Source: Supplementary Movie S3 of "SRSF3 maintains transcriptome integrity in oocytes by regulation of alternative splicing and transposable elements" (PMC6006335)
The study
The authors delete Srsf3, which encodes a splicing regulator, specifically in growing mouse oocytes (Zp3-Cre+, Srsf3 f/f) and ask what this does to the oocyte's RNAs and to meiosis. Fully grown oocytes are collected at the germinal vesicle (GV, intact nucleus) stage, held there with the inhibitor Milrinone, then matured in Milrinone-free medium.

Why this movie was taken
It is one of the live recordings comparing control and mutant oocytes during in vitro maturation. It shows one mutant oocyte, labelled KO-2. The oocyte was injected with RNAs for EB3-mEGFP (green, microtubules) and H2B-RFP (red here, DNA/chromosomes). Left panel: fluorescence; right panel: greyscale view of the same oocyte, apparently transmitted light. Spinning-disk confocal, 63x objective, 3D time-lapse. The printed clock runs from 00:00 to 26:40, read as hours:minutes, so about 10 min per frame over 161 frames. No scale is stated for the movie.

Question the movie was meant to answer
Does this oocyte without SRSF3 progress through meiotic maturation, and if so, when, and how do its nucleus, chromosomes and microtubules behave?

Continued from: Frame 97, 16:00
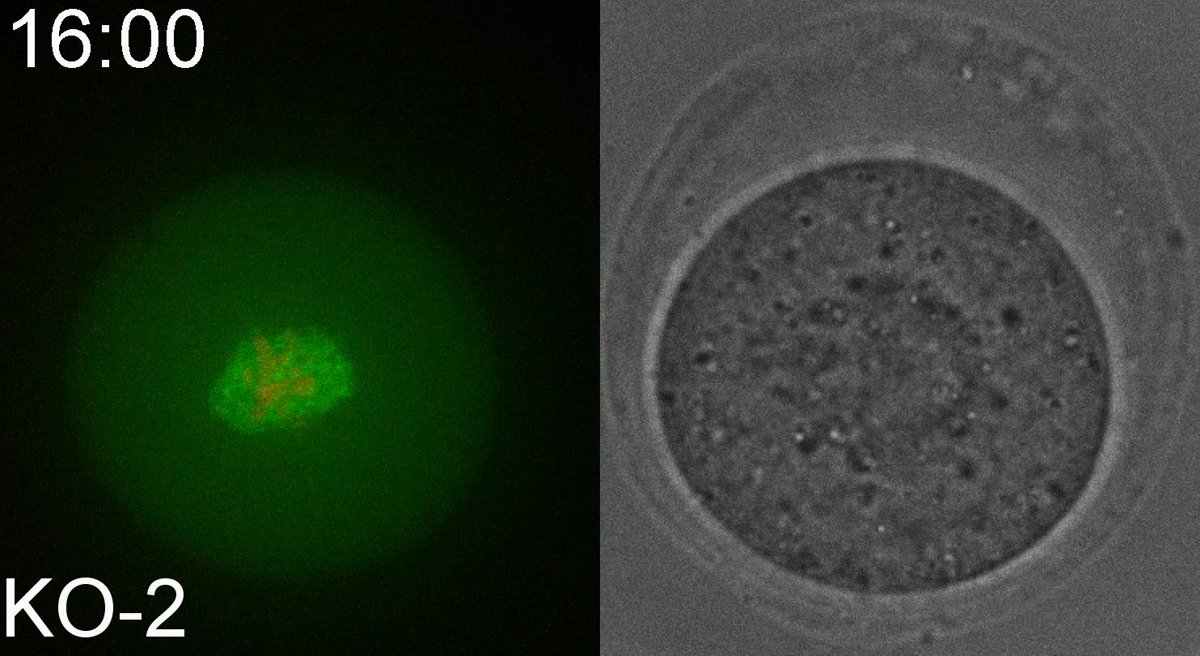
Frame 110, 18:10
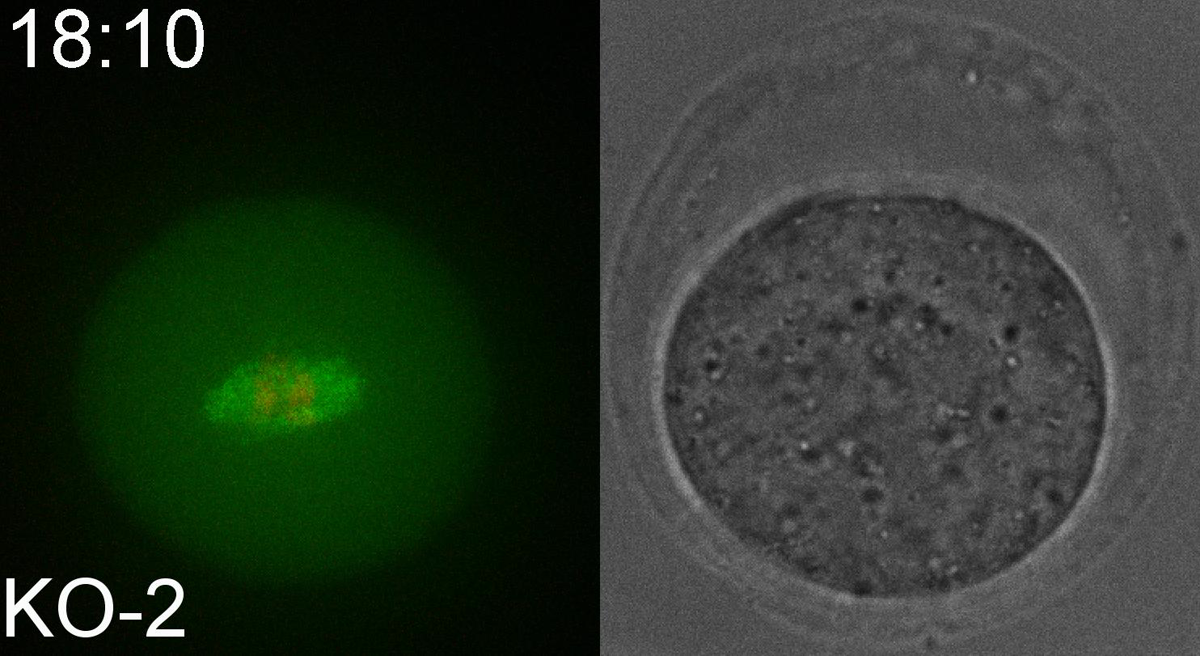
The oocyte's spindle has become clearly bipolar about twelve hours after GV breakdown, but its chromosomes have probably not entered anaphase I. Between 16:00 and 18:10 the EB3-mEGFP mass narrows by about a quarter, lengthens by about a tenth and tapers at both ends. Late sorting of microtubule-organizing centres and kinesin-5 sliding could shape it this way, although a change in tilt may add to it.

H2B-RFP forms a single irregular cluster until about 17:00, shows two lobes from 17:10, and at 18:10 appears as two groups side by side along the spindle axis. This resembles early anaphase, yet the outer edges of the whole mass have not moved toward the poles: the chromosomes still cover about the same length of spindle as at 16:00. If separase had cleaved arm cohesin, the sets should move apart quickly; in the study's control recording they go from one plate to two well-separated sets within ten minutes. A split, poorly aligned plate or a tilted view therefore fits better. The delay is now clear, two hours beyond the control's anaphase, with the spindle still central.

The cortex on one flank of the spindle flattens and recedes from the zona, mainly after 17:00. Actomyosin contraction may cause this, more than the uniform water loss suggested earlier. No cleavage furrow or polar body is visible.

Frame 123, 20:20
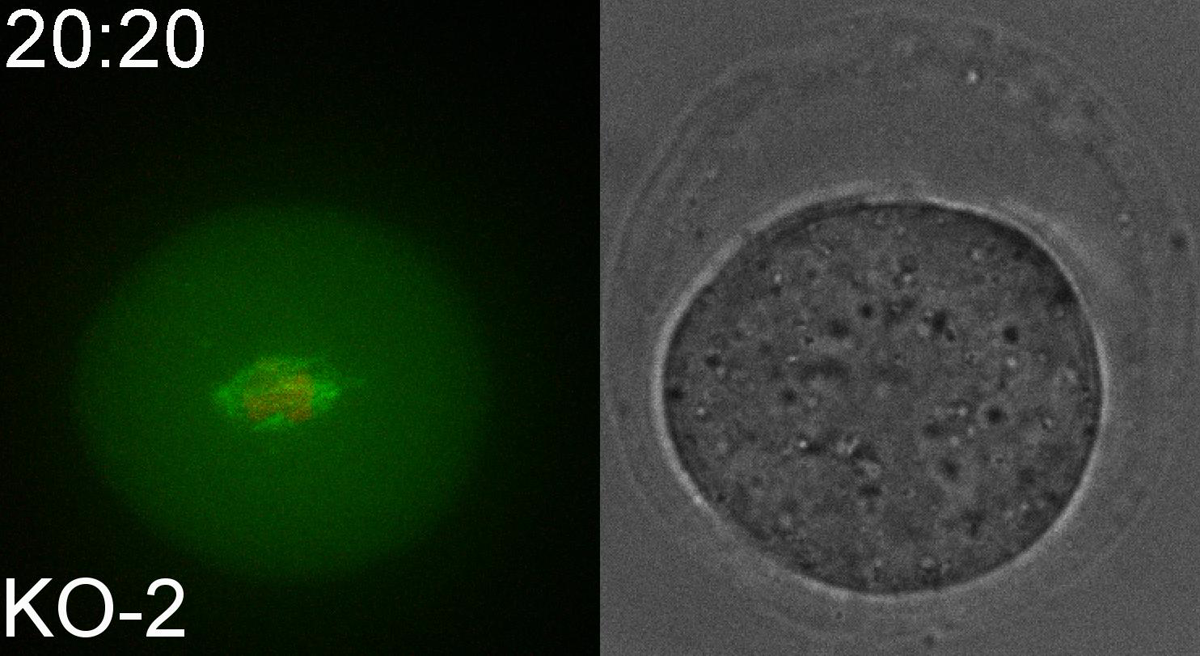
The oocyte has not entered anaphase I: about fourteen and a half hours after GV breakdown, its chromosomes still lie together inside the spindle. The two H2B-RFP groups seen at 18:10 keep nearly the same spacing for two hours, shift in relative brightness, and by 20:20 are bridged into a single uneven mass. Separase cleavage of arm cohesin would normally send homologues poleward within tens of minutes and irreversibly, so this confirms that the split was a poorly aligned plate or a tilted view rather than separation.

The spindle stays bipolar but shortens by roughly a sixth, where anaphase would lengthen it, and EB3-mEGFP becomes ragged at its edges. Reduced outward sliding or weakened pole organisation could explain this, with some contribution from tilt. Persistent prometaphase arrest is the better reading, probably because unstable attachments keep APC/C restrained, although checkpoint activity is not measured.

The spindle remains near the centre. The cortex on the already flattened flank recedes only slightly more, with no furrow or polar body.

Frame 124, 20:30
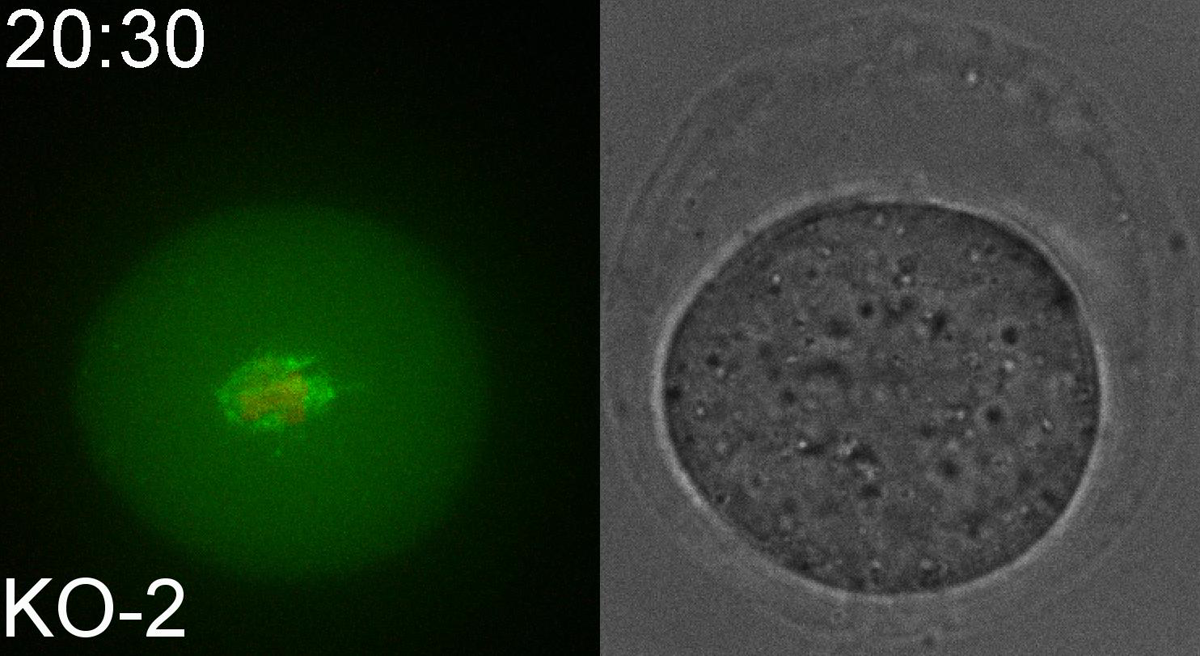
The oocyte stays in its prometaphase-like state over these ten minutes, about fourteen and a half hours after GV breakdown. H2B-RFP keeps almost the same irregular shape, including the notch on one side, so the chromosomes have neither aligned further nor begun to separate.

The microtubules, by contrast, are rearranging. The spindle is about 8% shorter and slightly wider than ten minutes earlier, one end looks blunter and a small tuft juts from its flank. This could reflect loosely held poles giving way, but a slight tilt would look similar, and one step is too little to call spindle collapse. EB3-mEGFP looks brighter around the chromosomes only because the whole image brightens by about 15% in this step, an imaging change; relative to the cytoplasm, the spindle is no brighter. A faint spot just outside the spindle might be a stray microtubule-organizing centre, though one frame cannot establish that.

The spindle remains near the centre, and the cortex shows no furrow or polar body.

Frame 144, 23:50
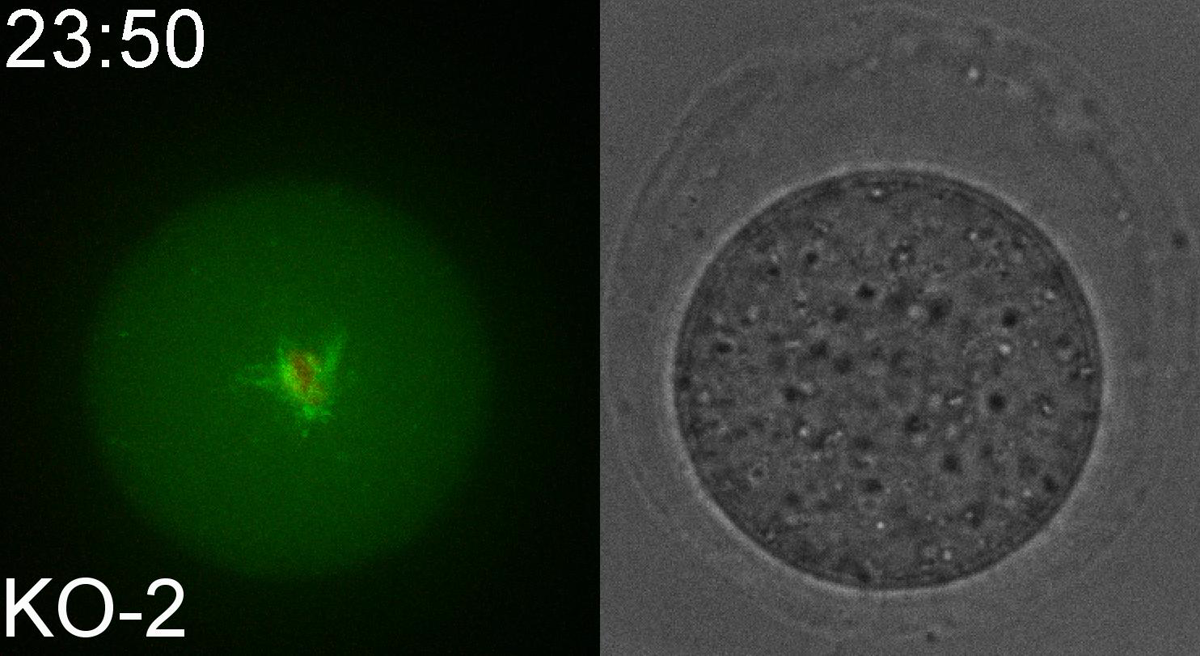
The oocyte's spindle loses its bipolar organisation early in this interval, about fifteen hours after GV breakdown and still without anaphase. The tuft at 20:30 now looks like an early sign: by 21:00 the spindle has shortened and widened until it is about as broad as long. By 21:20 a microtubule arm projects from one side and a thick bundle lines the other, and from 22:40 that second side splays outward. At 23:50, eighteen hours after breakdown, EB3-mEGFP marks a smaller mass with several uneven arms. Tilt could shorten a spindle but would not readily produce these arms, so failing pole cohesion or bundling, with less microtubule assembly, is more likely. Failing metabolism in an ageing oocyte could also contribute, and because the change accelerates just after the imaging step at 20:30, a light or handling disturbance cannot be excluded.

The chromosomes draw into a smaller, narrower H2B-RFP clump, about a third smaller in area, rather than two sets, perhaps because weaker spindle forces no longer spread them, though a changed viewing angle may add to this.

The flattened cortex bulges back mainly by 22:10, leaving a nearly round cell, so the flattening was reversible, consistent with relaxing cortical tension. The spindle stays near the centre, and no polar body forms.

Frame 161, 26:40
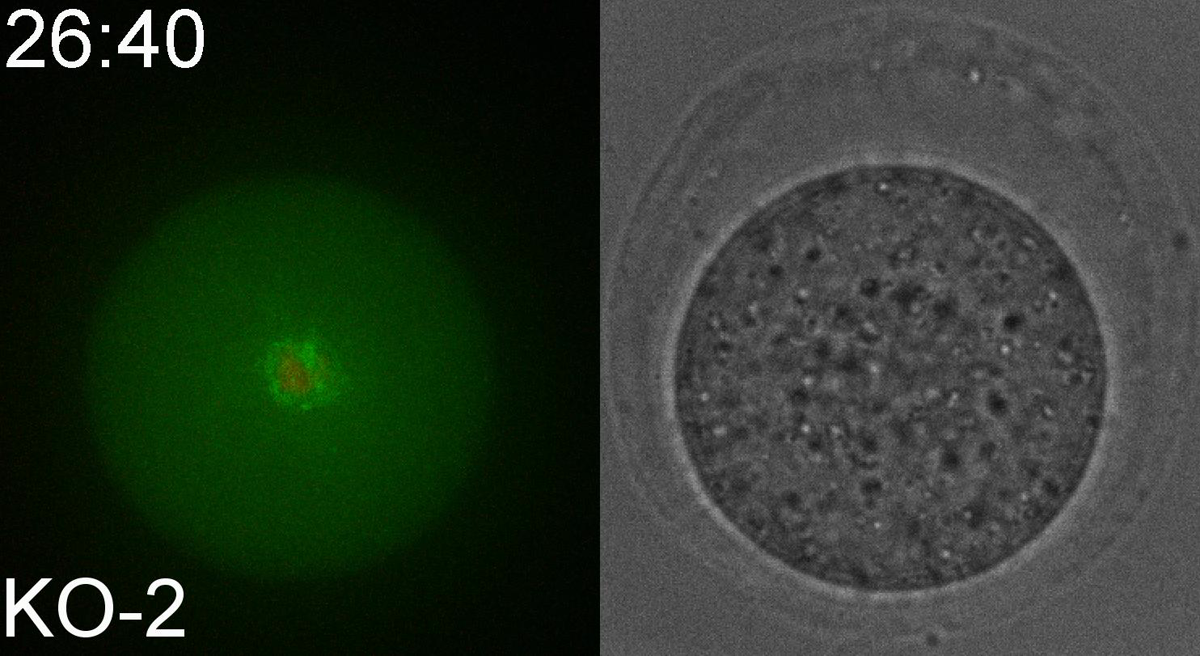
The oocyte ends the recording without completing meiosis I: nearly 21 hours after GV breakdown its spindle has collapsed into a small, roughly round microtubule cage around one main chromosome mass. The arms seen at 23:50 are not stable poles. One withdraws by 24:50 as others jut out elsewhere, and after 25:40 these shorten until EB3-mEGFP marks only a dimmer shell. Microtubules near chromatin probably still grow, perhaps supported by Ran-GTP, while pole cohesion and outward sliding fail. Bleaching or reporter loss could explain dimming, but not the lost arms.

H2B-RFP broadens again at 24:20, so the narrow clump at 23:50 was probably partly a viewing angle. A small side group emerges from about 24:40, clearest until 25:20, and stays beside the main clump, faintly, to the end. It never moves away as a separating set would, so it may be a few chromosomes loosely held at the edge of the cage.

The intact, round cell argues against overt lysis, though ageing may contribute to collapse. This mutant oocyte resumed meiosis late, then stalled before anaphase with a central spindle and no polar body. Checkpoint arrest remains plausible but untested. The study's control recording formed a polar body by about 11 hours on its clock, but attributing the failure to SRSF3 loss needs more oocytes of each genotype.

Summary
A fully grown mouse oocyte resumes meiosis when cAMP falls and CDK1 activates. It then builds a spindle without centrioles, using microtubule-organizing centres and chromatin signals, from RNAs stored during growth. This mutant oocyte kept its germinal vesicle (GV) for almost six hours, with H2B-RFP around a sharp nucleolus. EB3-mEGFP foci appeared over the nucleus from 03:40 and brightened from 04:50, and nucleolus and chromatin rim vanished at about 05:50 to 06:00, marking probable GV breakdown.

Microtubules formed a ball by 08:20 and a broad, probably bipolar barrel by 11:40. Chromosomes gathered and loosened repeatedly between 12:30 and 16:00 without a stable plate. A tapered bipolar spindle was clear at 18:10, when the chromosomes looked split in two, but the groups kept their spacing for two hours and were bridged by 20:20. The spindle shortened, lost its two-ended shape by 21:00, sent out uneven arms, and by 26:40 had collapsed into a small cage around one main chromosome mass. Unstable kinetochore attachment and sustained APC/C inhibition could explain the stall; neither was measured.

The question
The movie answers the question clearly for this oocyte's outcome, but only partly for its causes. The oocyte resumed meiosis, with GV breakdown inferred at about 05:50 to 06:00, since the envelope is unlabelled. The study's control recording shows breakdown by 00:30 on its own clock, so this is a marked delay even though the washout times are not stated. The oocyte then formed a spindle (08:20, 11:40) but did not complete meiosis I. Its chromosomes never separated (18:10 to 20:20), its spindle stayed near the centre, and no polar body was visible by 26:40. The control moved its spindle toward the cortex, entered anaphase about ten hours after breakdown and formed a polar body by about 11:00. A second mutant recording kept its nucleolus and uncondensed chromatin to its end at 22:10, so late and absent resumption both occur. One oocyte of each kind cannot show that SRSF3 loss caused the later stall, nor whether checkpoint arrest, spindle weakness or poor health dominates. Replicate oocytes are needed.

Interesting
1. The oocyte's diameter falls by about 12% over the movie, mostly between 08:00 and 18:30, and one flank flattens after 17:00 then rounds by 22:10. The control and the other mutant recording shrink by no more than about 3%. Water loss and reversible cortical tension may both contribute. Shrinkage is likely real, though section depth adds uncertainty; the cause is a guess. Volume from 3D membrane imaging, phospho-myosin staining and more controls would test it.

2. The chromosomes look split into two groups at 18:10 but never move poleward. This could mean intact bivalents held on unstable attachments in a poorly aligned plate. I am fairly sure anaphase did not start, since control homologues separate within ten minutes; tilt could also explain the apparent split. Kinetochore tracking, MAD2 staining, a securin or cyclin B reporter and an MPS1 inhibitor would distinguish attachment failure from checkpoint arrest.

3. The spindle became bipolar late, then lost its poles within about half an hour after 20:30, suggesting failed maintenance as well as slow building. The sequence is fairly certain; whether it reflects missing spindle proteins, ageing or a disturbance at the imaging step at 20:30 is not. Pericentrin staining, timed comparison with control oocytes held in metaphase I, and rescue by SRSF3 expressed during growth would help.

